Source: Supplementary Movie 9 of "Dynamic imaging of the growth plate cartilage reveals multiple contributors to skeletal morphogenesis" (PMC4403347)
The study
The authors culture embryonic bird metacarpals, whose growth plate cartilage is the template for long bone, film them live, and track individual cells of the proliferative zone in 3D over time to study how cell behaviours relate to cartilage growth.

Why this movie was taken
It applies to quail the tracking method first used in chick. The metacarpal comes from a transgenic quail expressing the nuclear marker H2B-mCherry; no drug treatment is mentioned. It was imaged with one-photon 561 nm excitation, 1 µm optical sections, about 80 µm thickness. The raw fluorescence is not shown: each green sphere is a segmented nucleus, and each line is the track of one nucleus, coloured by time from blue (early) to red (late) as in the colour bar. Whole tracks are drawn from the first frame. Single panel; printed clock 0:00:00 to 17:08:21 (read as h:min:s) over 17 frames, roughly one per hour. Scale bar 30 µm. Which end of the bone is up is not labelled.

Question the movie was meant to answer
How do individual nuclei move during culture, and does their movement depend on position, direction or time?

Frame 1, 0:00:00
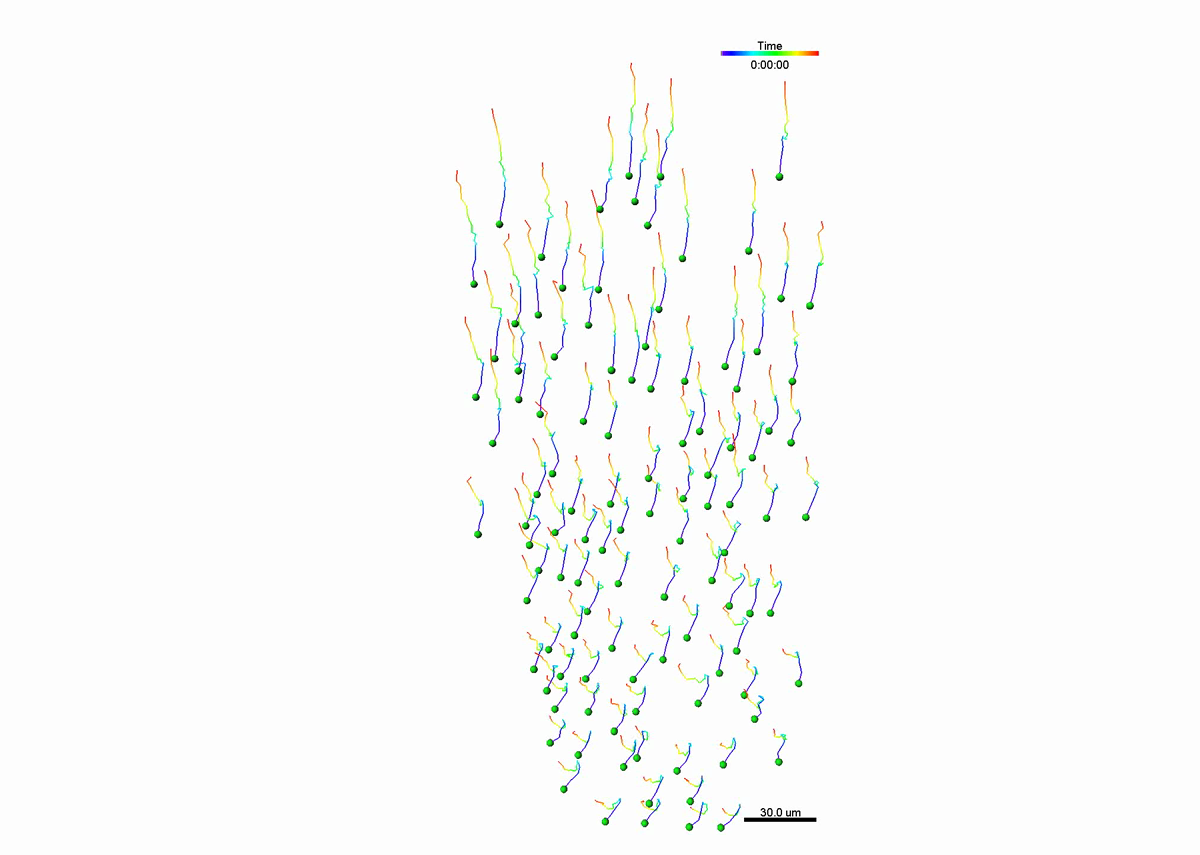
The system is the growth plate cartilage of an embryonic quail metacarpal, where chondrocytes sit in a collagen- and proteoglycan-rich matrix they secrete themselves. In growth plates generally, proliferative chondrocytes divide, their daughters rearrange toward columns along the bone axis, and matrix deposition plus later hypertrophy push cells apart, lengthening the template. Because chondrocytes are encased in matrix, their nuclei should mostly be carried by the expanding tissue rather than crawl. H2B-mCherry marks chromatin, so each sphere reports a nucleus, not a cell outline; division, cell shape and matrix are not directly visible. The experiment asks how far, and in which direction, each nucleus moves.

At time zero the tracked nuclei are scattered through the tissue at their starting positions, without obvious long columns. The pre-drawn tracks already preview the outcome: neighbours follow similar paths, and net displacement is graded, from roughly 40–50 µm at one end of the field to about 10 µm at the other, where paths hook sideways. A uniform shift of the explant would give equal tracks, so this gradient indicates that the cartilage lengthens along the axis. The bends shared at similar times probably reflect whole-explant drift or settling, superimposed on growth.

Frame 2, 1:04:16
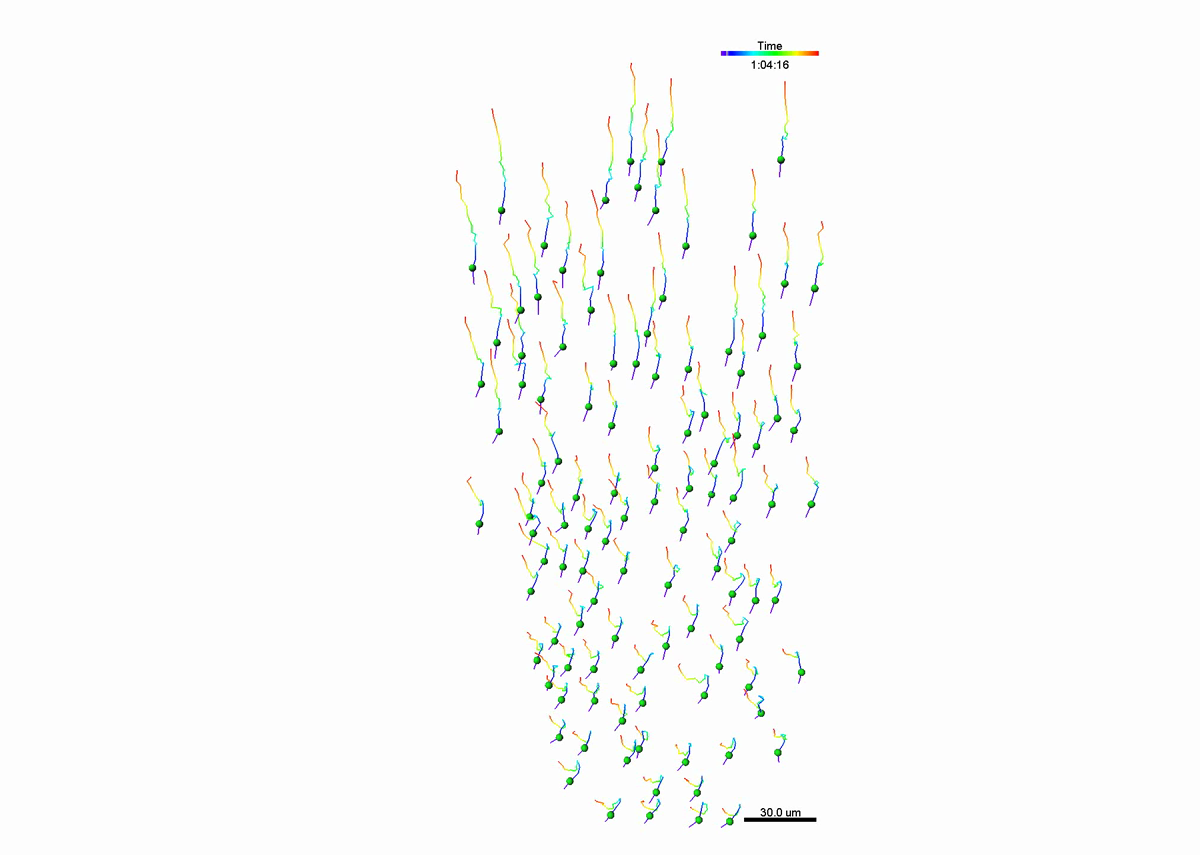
During the first hour, the cartilage carries every tracked nucleus the same general way along the axis, about 6 µm at the end with the longest tracks and roughly 4 µm at the other, where part of the step is sideways. The motion shared by all of them cannot be growth within the field: it is probably explant drift, or push from cartilage outside the view. The extra axial advance at the far end, about 3 µm across some 270 µm of tissue, would mean stretching of around 1% per hour, but one interval is noisy and this is only a first estimate.

Neighbouring nuclei keep their relative positions and none visibly overtakes another, as expected for chondrocytes carried in their matrix rather than crawling independently. Matrix deposition and cell enlargement could both drive such stretching. No track branches here, so these tracks neither show division nor rule it out.

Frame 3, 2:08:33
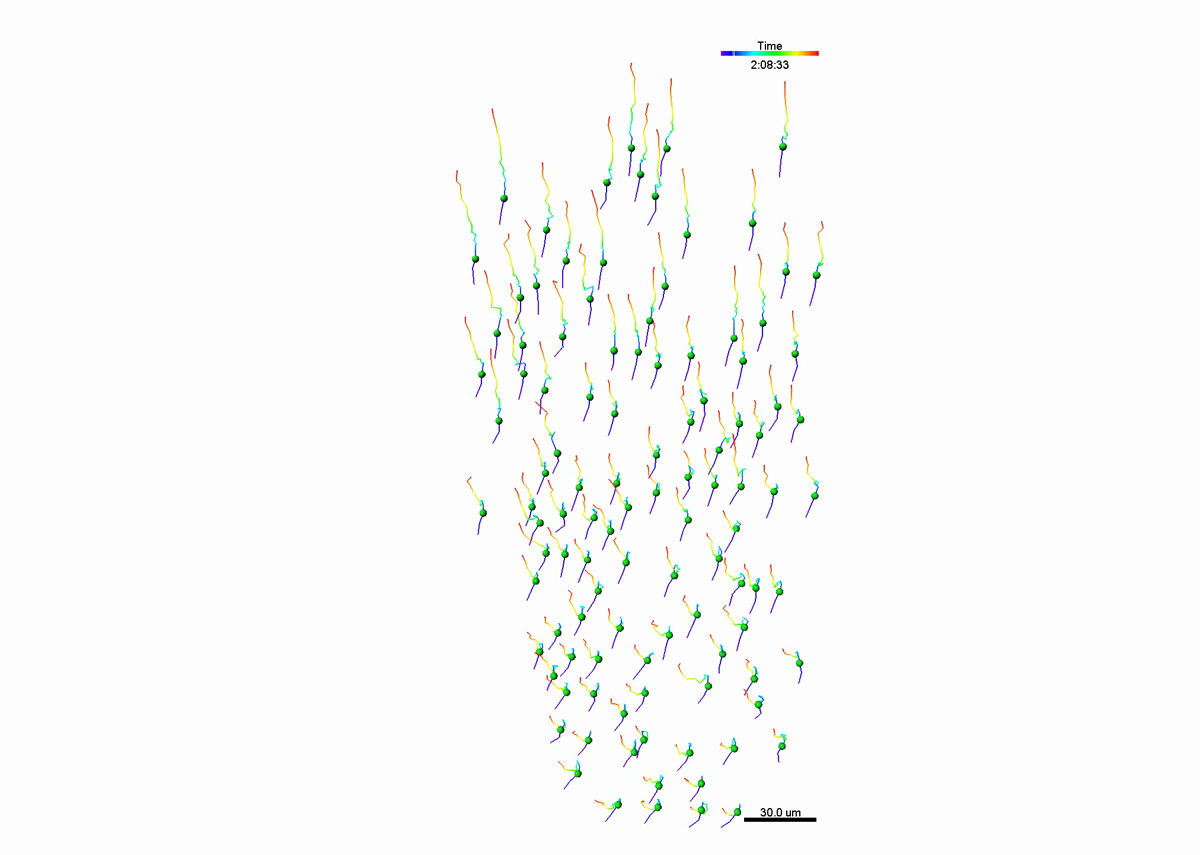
The cartilage keeps carrying its nuclei along the axis, and the gradient persists through a second hour. Nuclei at the end with the longest tracks advance about 5–6 µm, mid-field ones roughly 4–5 µm, and those at the opposite end 3–4 µm, plus up to about 3 µm sideways. That 2 µm difference across some 275 µm is about 0.7% stretching per hour, a little below the first estimate but within its error. Because the intermediate nuclei move by intermediate amounts, the elongation looks distributed through the tissue rather than made at one boundary, though most of each step is still shared motion that drift could supply.

Neighbours do not advance identically: steps differ by 1–2 µm even side by side. Uneven local matrix swelling, cell rearrangement or nuclear shifts within the cell could do this, as could segmentation error. Still, neighbourhoods stay largely intact, which favours passive carriage over independent migration.

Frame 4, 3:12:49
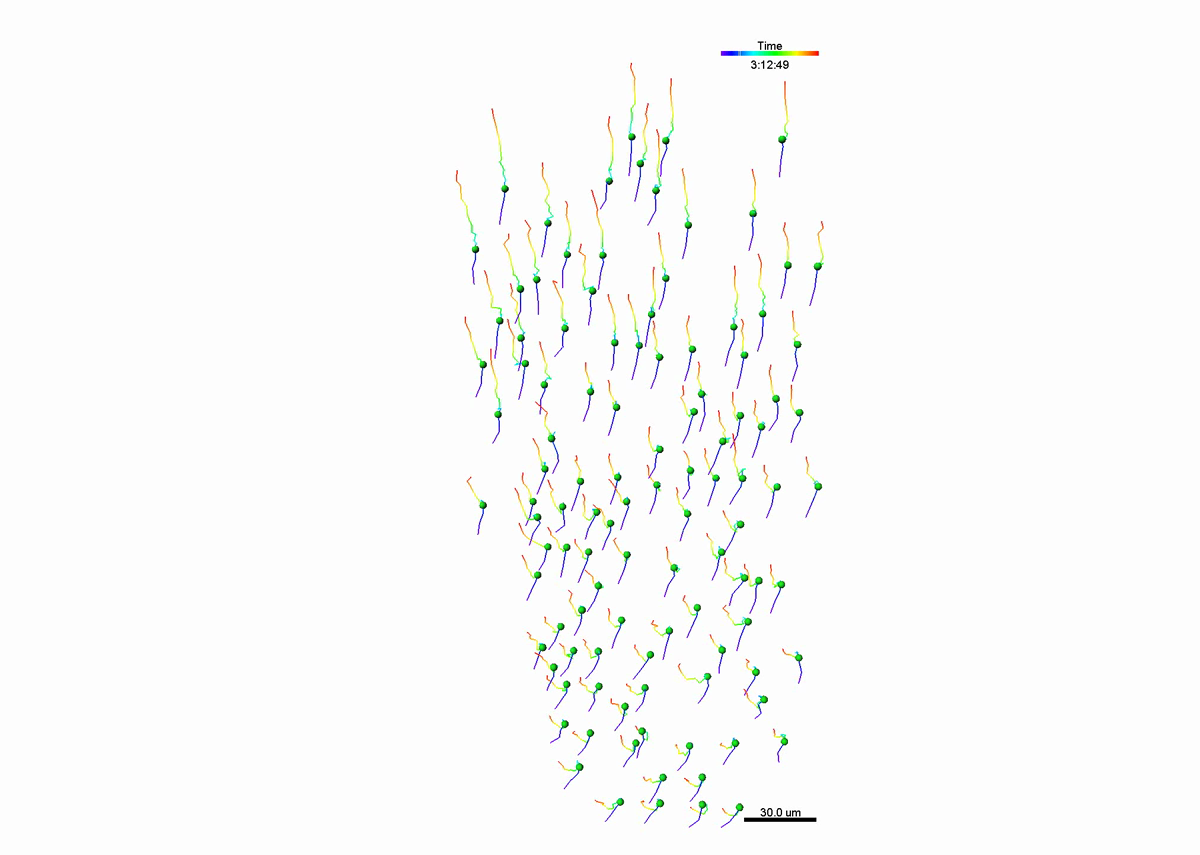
The cartilage still carries its nuclei along the axis, but more slowly: typical steps have dropped to about 3–4 µm at the end with the longest tracks and 2–3 µm at the other, and the sideways component there has shrunk to roughly 1 µm. Because the slowing affects the whole field, it probably reflects fading drift or explant settling rather than every chondrocyte changing its behaviour. The end-to-end difference is now only about 1 µm, or 0.3–0.4% stretching per hour, which is close to local scatter. The earlier rates of 0.7–1% should therefore not be taken as steady growth.

Some neighbours are moving unequally. One mid-field nucleus advances about 5 µm while the one just behind it moves under 2 µm, and near the leading end one nucleus almost stalls beside others advancing 4–5 µm. Local rearrangement or uneven matrix expansion could do this, as could segmentation error; one interval cannot distinguish them. Most neighbourhoods remain intact.

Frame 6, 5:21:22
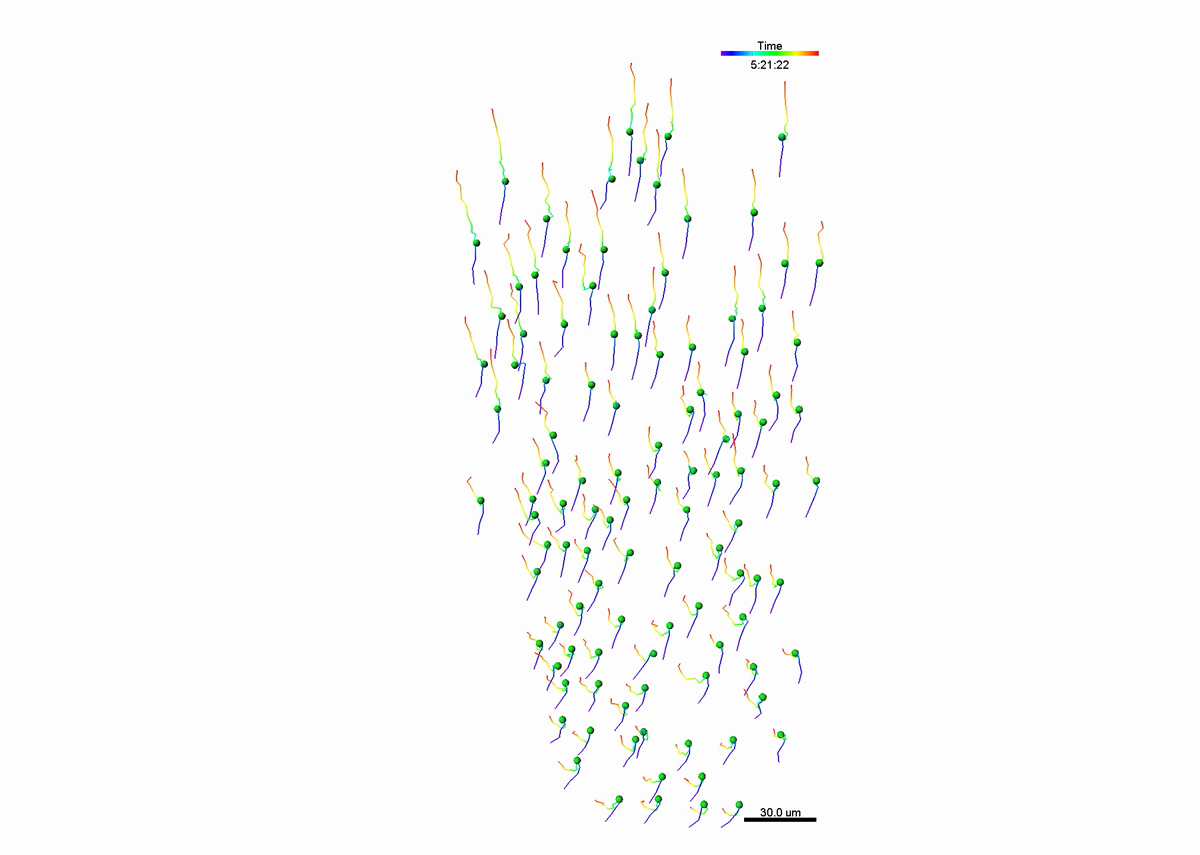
The cartilage has almost stopped carrying its nuclei: over about two hours most advance only 1–3 µm at the end with the longest tracks and 0–2 µm at the other, roughly 1 µm per hour or less, and the shared sideways motion has nearly vanished. Because the slowdown spans the field, fading explant drift still explains most of it better than chondrocytes changing behaviour together. Stretching has slowed as well, to under 0.2% per hour, small but detectable when all nuclei are pooled, mostly in the first of the two hours; in the second it cannot be told from zero, so a real lull in growth is possible. Summed since the start, axial displacement is about 16 µm against 10 µm, or roughly 3% stretching, most of it early.

With less shared motion, local differences stand out. Two neighbours about two-thirds of the way to the leading end advance 3.5–4 µm while others nearby manage 1 µm. Near one flank, a nucleus shifts about 4 µm sideways in the second hour without its neighbours following. The companion movie of dividing nuclei in this explant shows it splitting in that hour, with daughters about 7 µm apart mainly across the axis; the track here follows only one. Such crosswise division is known in chick metacarpals (PMC5634781), so this jump is a mitosis and not migration.

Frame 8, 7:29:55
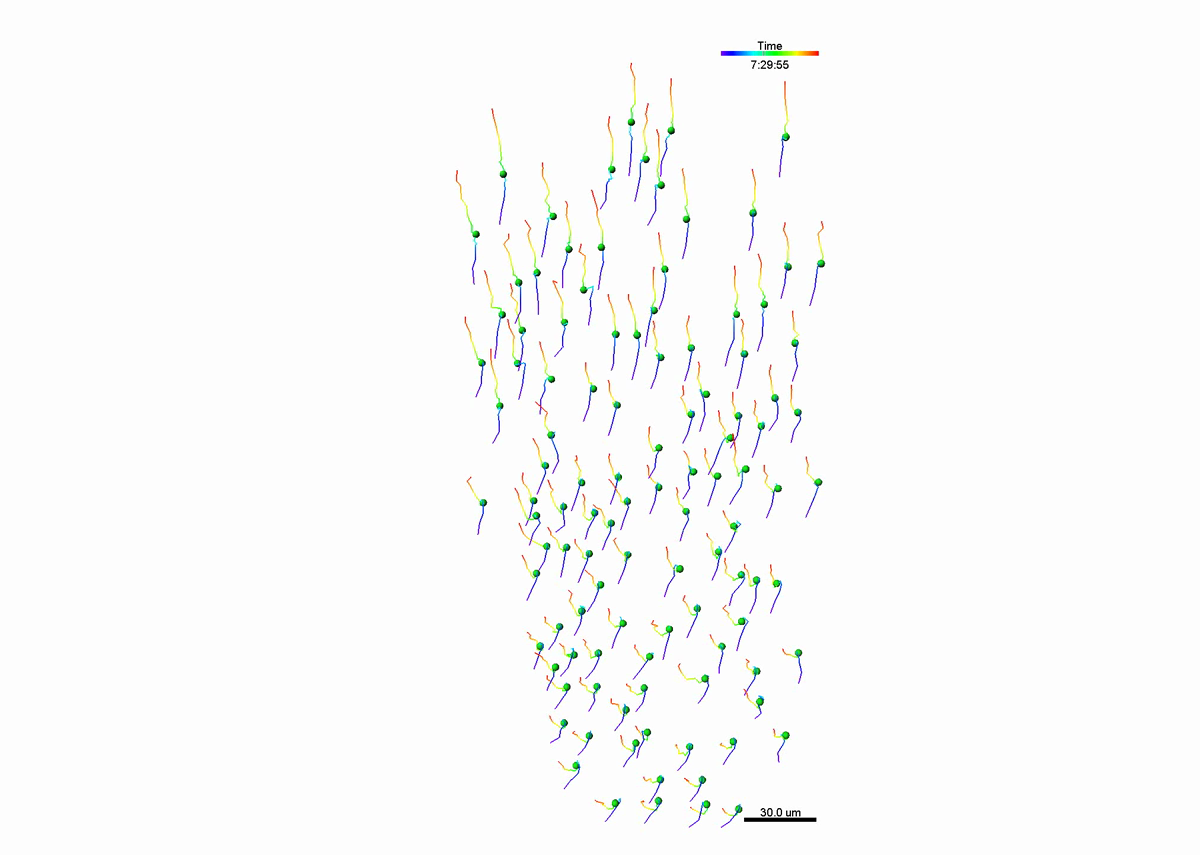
The shared motion that had carried the cartilage along has now stopped, or slightly reversed, yet the tissue still lengthens. Over two hours, nuclei at the end with the longest tracks advance up to 3–4 µm, while most mid-field and far-end nuclei stay put or slip back about 1–2 µm. On average that separates the ends by nearly 3 µm, or about 0.5% stretching per hour. Drift alone cannot create a difference within the tissue, so stretching has picked up again after nearly pausing, even as the drift faded out.

The advance is uneven across the width: several nuclei on one side of the leading end and near its middle gain 3–4 µm while those on the other side barely move. Unequal expansion or slight bending could explain this.

The daughter nucleus that shifted sideways earlier has kept its new place. A second nucleus, nearer the leading end, now shifts about 4 µm sideways without its neighbours. The companion movie of dividing nuclei shows this one splitting in the same hour, again with daughters about 7 µm apart and lying across the axis. Only one daughter is tracked here, so the division appears as a sideways jump.

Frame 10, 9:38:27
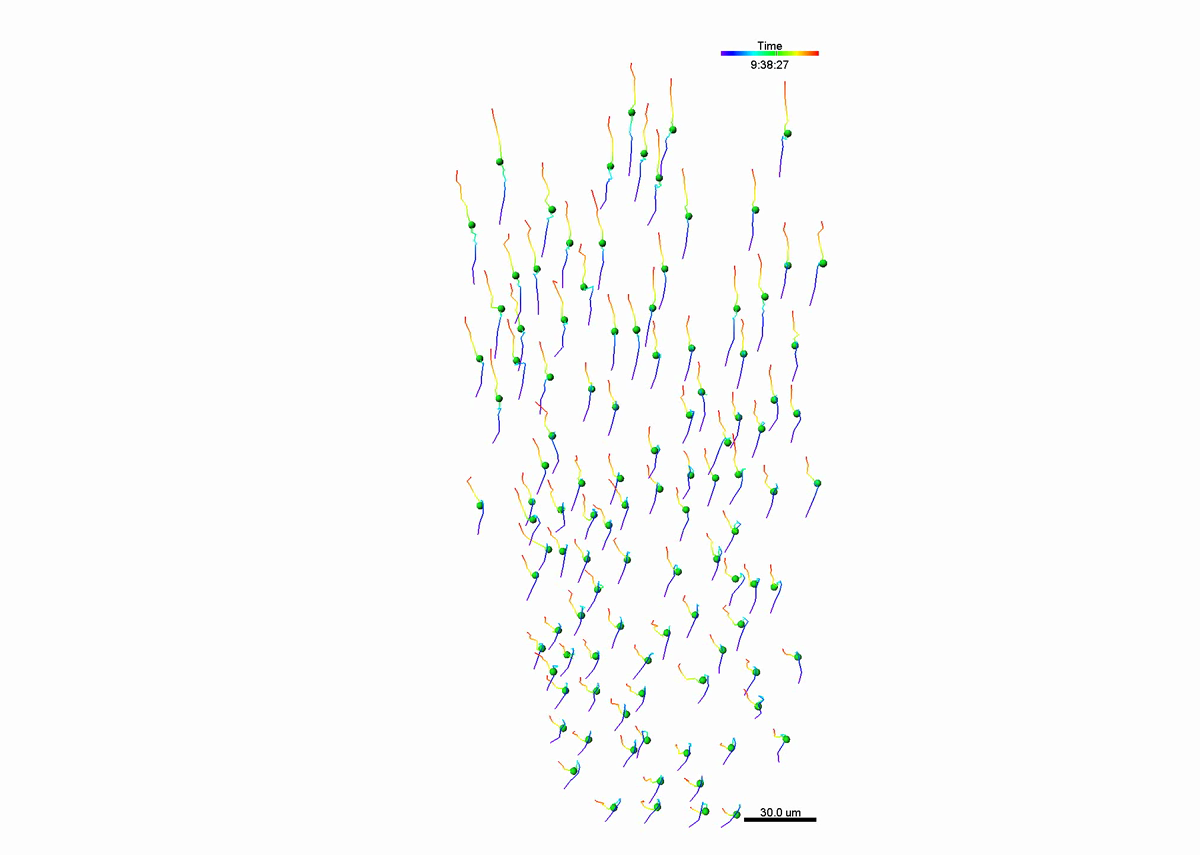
The cartilage is visibly stretching now that shared drift is small. Over two hours, nuclei toward the leading end mostly advance 1–4 µm, mid-field ones slip back slightly, and those at the opposite end slip back about 2–2.5 µm. The ends therefore separate by roughly 5 µm, or 0.9% per hour, nearly twice the rate of the previous two hours. Because displacement changes gradually along the axis, passive carriage in expanding tissue explains the opposite directions better than chondrocytes migrating two ways. The still point need not be a special growth centre: residual drift sets where it falls. Since the start, the ends have separated by about 16 µm, roughly 6%, so the lull near five hours was not a lasting halt.

The side that advanced more before still does, with two nuclei gaining 4–5 µm while several opposite gain under 1.5 µm, which supports uneven expansion or slight bending. Both nuclei whose sideways jumps marked divisions keep their new places, as expected for daughters held in their own matrix; neither has yet visibly pivoted back toward the axis.

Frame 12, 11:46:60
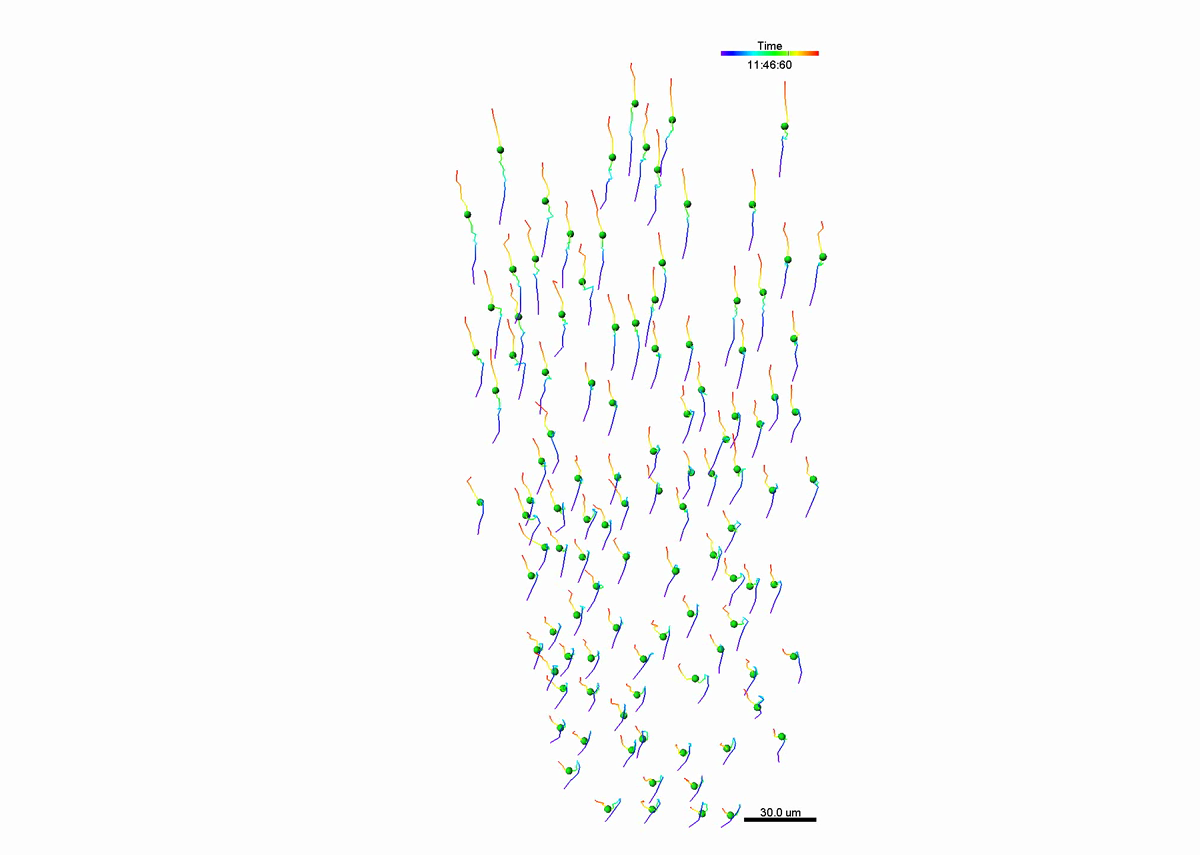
The cartilage keeps elongating at a similar or slightly slower pace. Nuclei toward the leading end advance mostly 2.5–5 µm in two hours, mid-field ones about 1 µm, and those at the opposite end stay put or slip back up to 1 µm. The ends thus separate by another 4.5 µm or so, about 0.8% per hour, making 20–21 µm (roughly 7.5%) since the start. The still point has moved from mid-field toward the trailing end, as expected if drift sets its place and it is not a fixed growth centre. In this interval the leading two-thirds stretch at about 0.7% per hour and the trailing third at about 0.3%, perhaps because more matrix is deposited or cells enlarge more there, although one interval is noisy.

Trailing nuclei also share a 2 µm sideways shift that leading ones largely lack, suggesting slight explant rotation or bending. The faster side still leads, by about 4 versus 2.5 µm. A third nucleus, on that flank, moves about 4 µm sideways in two successive steps. The companion movie of dividing nuclei shows it splitting obliquely by the end of the second step, so at least that step is a division with one daughter followed.

